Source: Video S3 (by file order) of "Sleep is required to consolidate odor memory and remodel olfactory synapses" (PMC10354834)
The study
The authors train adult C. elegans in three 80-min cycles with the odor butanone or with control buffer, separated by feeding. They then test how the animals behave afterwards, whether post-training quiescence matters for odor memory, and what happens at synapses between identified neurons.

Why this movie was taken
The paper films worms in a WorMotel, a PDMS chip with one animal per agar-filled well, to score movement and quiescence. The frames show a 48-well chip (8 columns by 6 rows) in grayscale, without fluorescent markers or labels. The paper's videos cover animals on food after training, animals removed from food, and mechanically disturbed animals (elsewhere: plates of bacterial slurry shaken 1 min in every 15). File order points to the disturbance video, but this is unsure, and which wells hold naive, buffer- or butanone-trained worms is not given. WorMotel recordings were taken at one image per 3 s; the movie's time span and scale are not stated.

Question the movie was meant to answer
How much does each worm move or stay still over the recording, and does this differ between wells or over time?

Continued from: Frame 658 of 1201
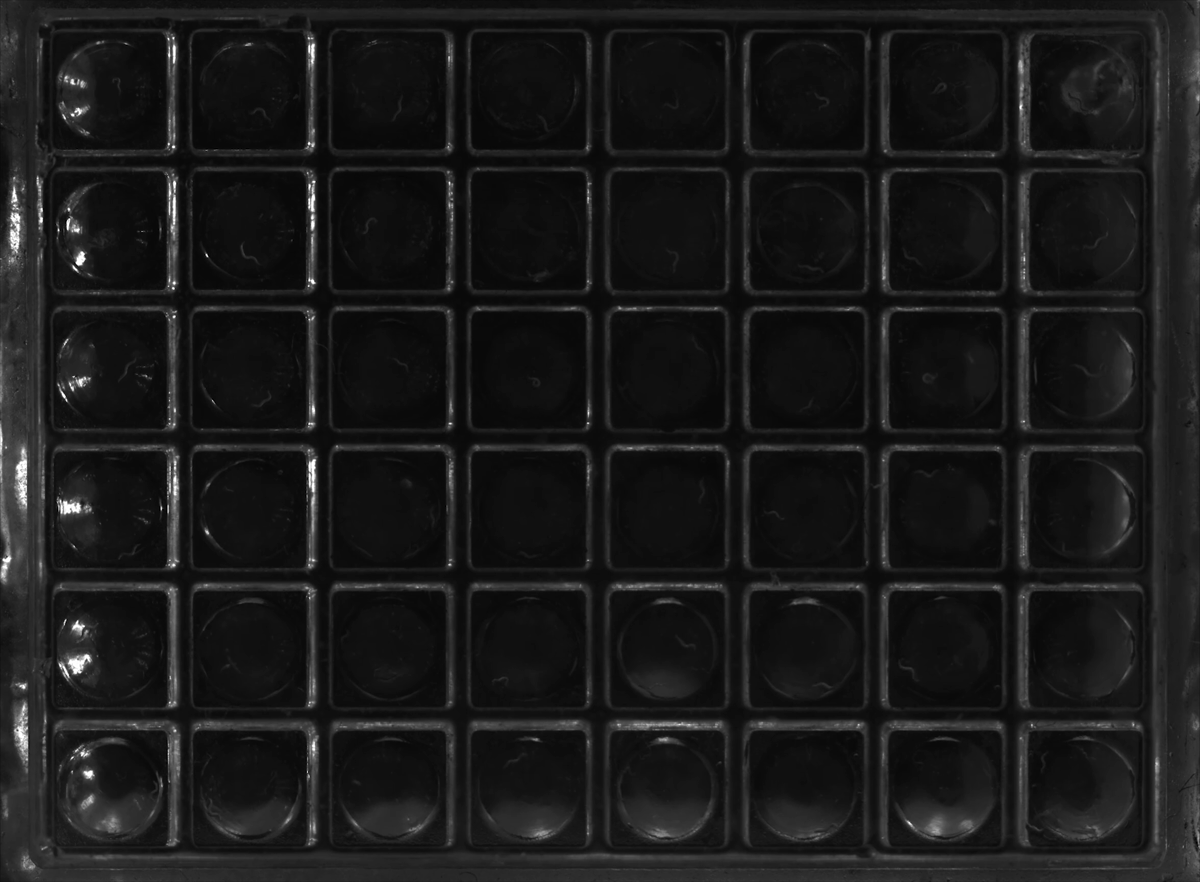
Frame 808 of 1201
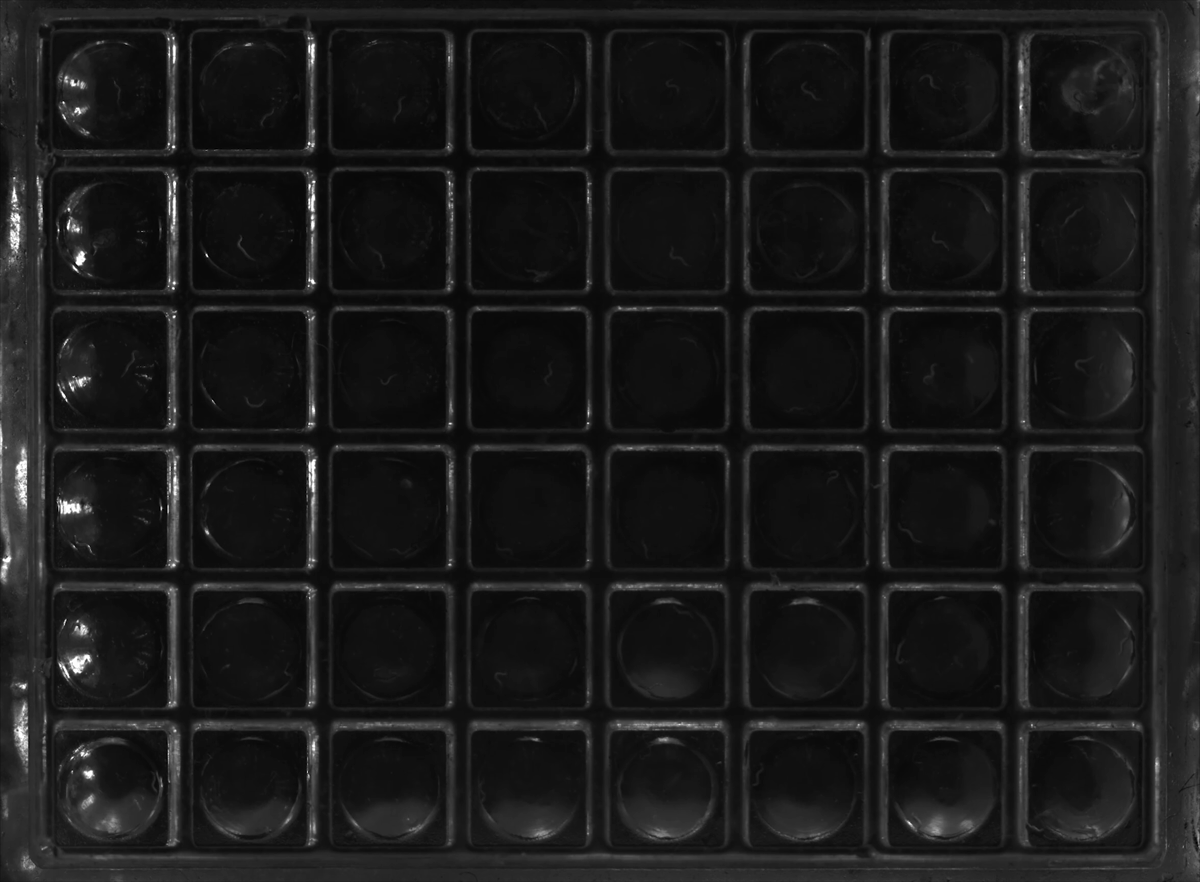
The upper-row worms grow quieter for part of this interval, as longer rests would produce. Between about frames 730 and 790, roughly half of the clearly imaged worms in those rows are in near-still bouts of two minutes or more at 3 s per frame, compared with about a third over the recording. The seventh third-row worm is one, holding a compact loop before opening into an S without leaving its spot. The third worm of that row first crawls from the upper right to mid-well, then holds nearly one posture for about 90 frames. This suggests quiescent bouts within dwelling, but a touch test would be needed to call them sleep.

Others stay active: the seventh top-row worm uncoils and shifts, and the fourth third-row worm opens from a coil.

Below, the leftmost fourth-row worm repeatedly crosses its well, and the third worm in that row also ranges widely, so their roaming drive is undiminished. The seventh fourth-row worm is the exception: after crossing its well, it stops at the left side of its agar at about frame 739 and does not move again here. No chip-wide arousal is evident.

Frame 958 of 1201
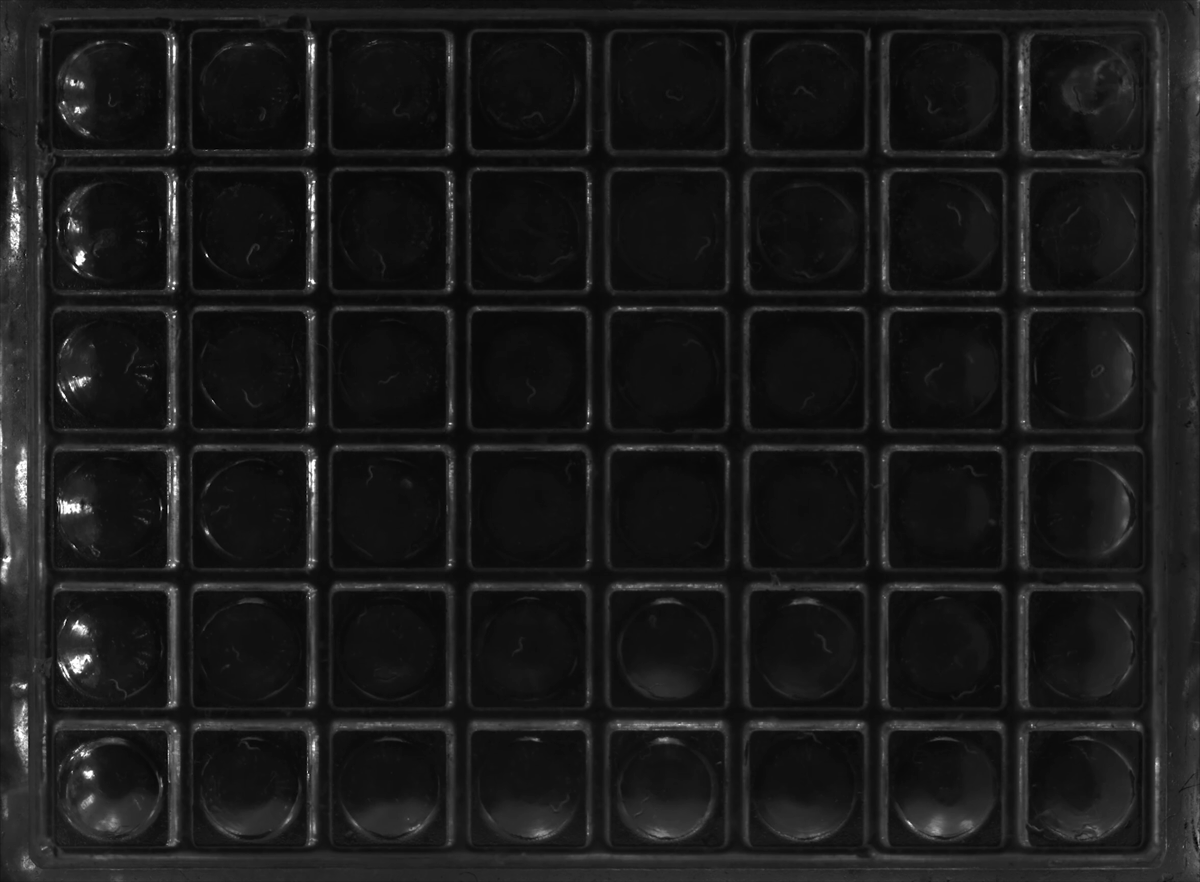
The upper-row worms still dwell, but stillness within that state varies from animal to animal. The second worm of the second row stays within about a body length yet passes through a hump, an S, a closed loop and an open hook, so its muscles are active and it is probably reorienting repeatedly. Its right-hand neighbour barely moves until about frame 931, some 10 min since it settled if frames are 3 s apart. In the third row, the second worm holds a shallow U that only deepens slightly, and the third keeps its spot while its small S gradually flattens. These fit quiescence interrupted by small adjustments.

The clearest rest is in a roamer. The seventh fourth-row worm keeps one posture at the left side of its well until about frame 913, nearly 9 min in all, then bends and crawls away. It was alive and its stillness was reversible, as quiescence requires, although responsiveness was not tested.

The three leftmost fourth-row worms remain roamers: the first moves from upper right down to lower left, and the third visits both sides of its well. No chip-wide arousal accompanies the waking.

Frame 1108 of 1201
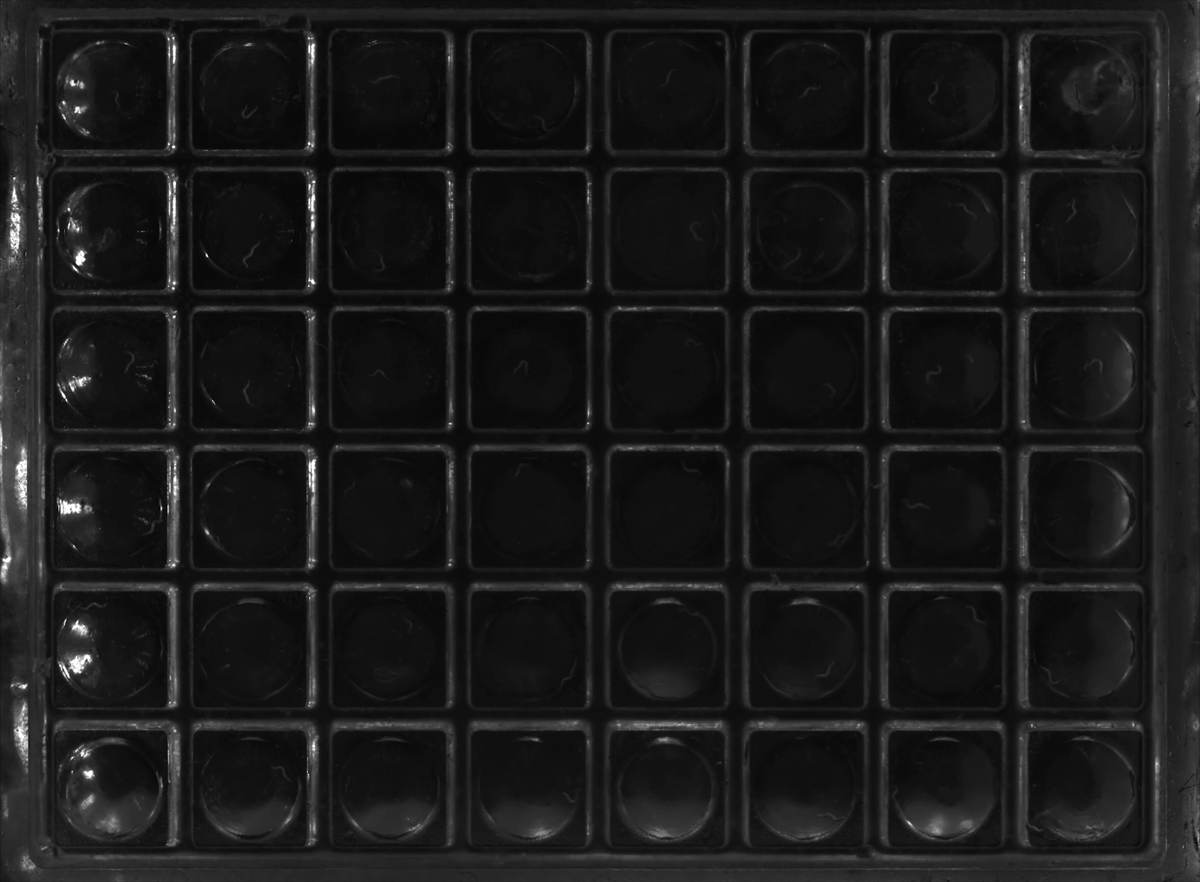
The two quiet third-row worms alternate near-stillness with re-bending, because their motor circuits rework the body without driving it away. The second worm goes from a shallow U through an S to a sharper hook in nearly the same spot, holding the S almost unchanged for about 70 frames. The third also rests for about a minute or more at a time before ending in a small hump. Short quiescent bouts inside dwelling remain the likeliest reading. The eighth worm of that row opens its closed loop and keeps re-bending nearby. Dwelling is not absolute: the third top-row worm leaves the lower part of its well for the upper middle.

The lower-row roamers are now travelling more effectively than at the start. Their net progress is about 0.16 mm/s at 3 s per frame, and the fifth fourth-row worm and the sixth and seventh fifth-row worms run laps of the agar margin where early on they turned and cut across it. In other work, worms removed from food turn often for about 15 min and then take longer, straighter paths (PMC4358340), which fits if these animals lack food. The leftmost fifth- and fourth-row worms also cross their wells repeatedly. No chip-wide arousal is evident.

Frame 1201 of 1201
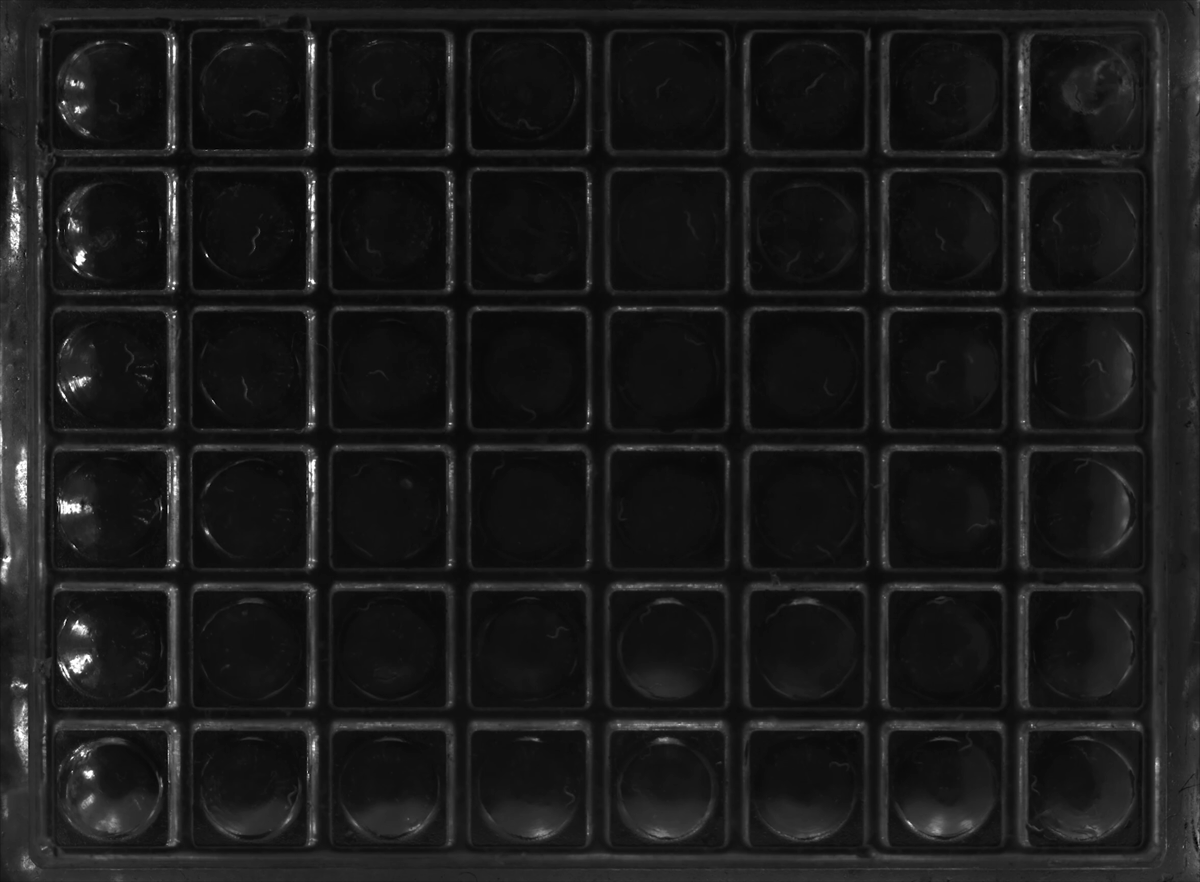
The two locomotor states last to the end of the recording, about an hour if frames are 3 s apart, so they reflect a sustained setting of the arousal and crawling circuits. The second third-row worm shifts among hook, C and S shapes on one spot, and the third flexes near its own: both are dwelling, with muscle active but little net drive. Their right-hand neighbour crawls from mid-well to the lower margin, so dwelling remains reversible. The leftmost third-row worm starts and ends with similar bends but straightens and hooks in between, so it is awake. The sixth worm of the second row, nearly unchanged throughout, is a better candidate for late quiescence.

The two leftmost worms of the fourth and fifth rows shuttle across their agar with no sign of tiring. The fourth bottom-row worm visits the left side and returns, showing why start and end positions alone can mimic rest.

No chip-wide arousal appears, so the movie does not support a disturbance protocol. A lasting split by row, with roamers that travelled farther per unit time as the recording went on, points to food more than to training, though without group assignments that remains an inference.

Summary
Each adult worm sets its own balance of travel, local movement and rest. Command interneurons and motor neurons drive body bends, while arousal circuits, neuropeptides and feeding state bias how often bends become travel (known from other work). Times assume 3 s per frame, about 60 min in total. From the first frames the states followed chip layout: upper three rows dwelled and nearly all identifiable worms in the lower three roamed, to frame 1201. The roamers' net progress rose from about 0.06 mm/s before frame 82 to about 0.16 mm/s between frames 958 and 1108, as they turned from crossing their wells to running along the margin. Dwellers alternated re-bending in place with near-still bouts of minutes, the longest about 14 min (sixth third-row worm, frames 232 to 511). Upper-row stillness was greatest around frames 730 to 790. A roamer could rest too: the seventh fourth-row worm stayed still from about frame 739 to 913, then crawled away. A lighting drop between frames 10 and 13 brought no shared response, and no chip-wide arousal was found.

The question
The movie answers most of it. Wells differ sharply and consistently: over three frames an upper-row worm typically shifts about 0.03 mm, a lower-row worm about 0.6 to 1.4 mm. Over time, dwellers change little while roamers cover more ground: all 13 well-tracked roamers had larger displacements in the last quarter than in the first. Quiescence-like bouts are present, mainly in the upper rows, and reversible, because the worms later moved. Sleep is not proven: responsiveness is not tested, compression may hide small movements in faint worms, and some wells show no identifiable worm. A companion chip movie shows no such row split, so well position alone is an unlikely cause. Food present above and absent below is the likeliest explanation, but group assignments are not given, so training cannot be excluded.

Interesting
1. Lower-row worms spend about 60% of their time near the agar margin at first and about 80% later, while many upper-row dwellers stay well inside, though two in the second row sit near the edge. Food could hold the dwellers, with the others searching along a boundary. I am confident of the pattern, but not of the cause. Test: map food, then swap it between rows, keeping training groups randomized.

2. Stillness interrupts both states: most clearly imaged upper-row worms have near-still bouts of two minutes or more, and at least two roamers stop for 4 to 9 min and then leave. Dwelling and quiescence may be separate controls, with RIS able to halt either. I am confident of the bouts, but the circuit is a guess. Test: touch or light probes during bouts, with pharyngeal pumping and RIS calcium imaging, in wild-type and RIS-ablated worms.

3. Roaming strengthens over about an hour. This could be the change from local to global search after food loss, which in other work takes about 15 min (PMC4358340), or sustained PDF signalling, which stabilizes roaming on food (PMC8660023). I am confident of the rise, but frames too far apart cannot separate faster crawling from straighter paths. Test: quantify speed and turning at full frame rate in wild-type and *pdfr-1* mutants, on and off food.

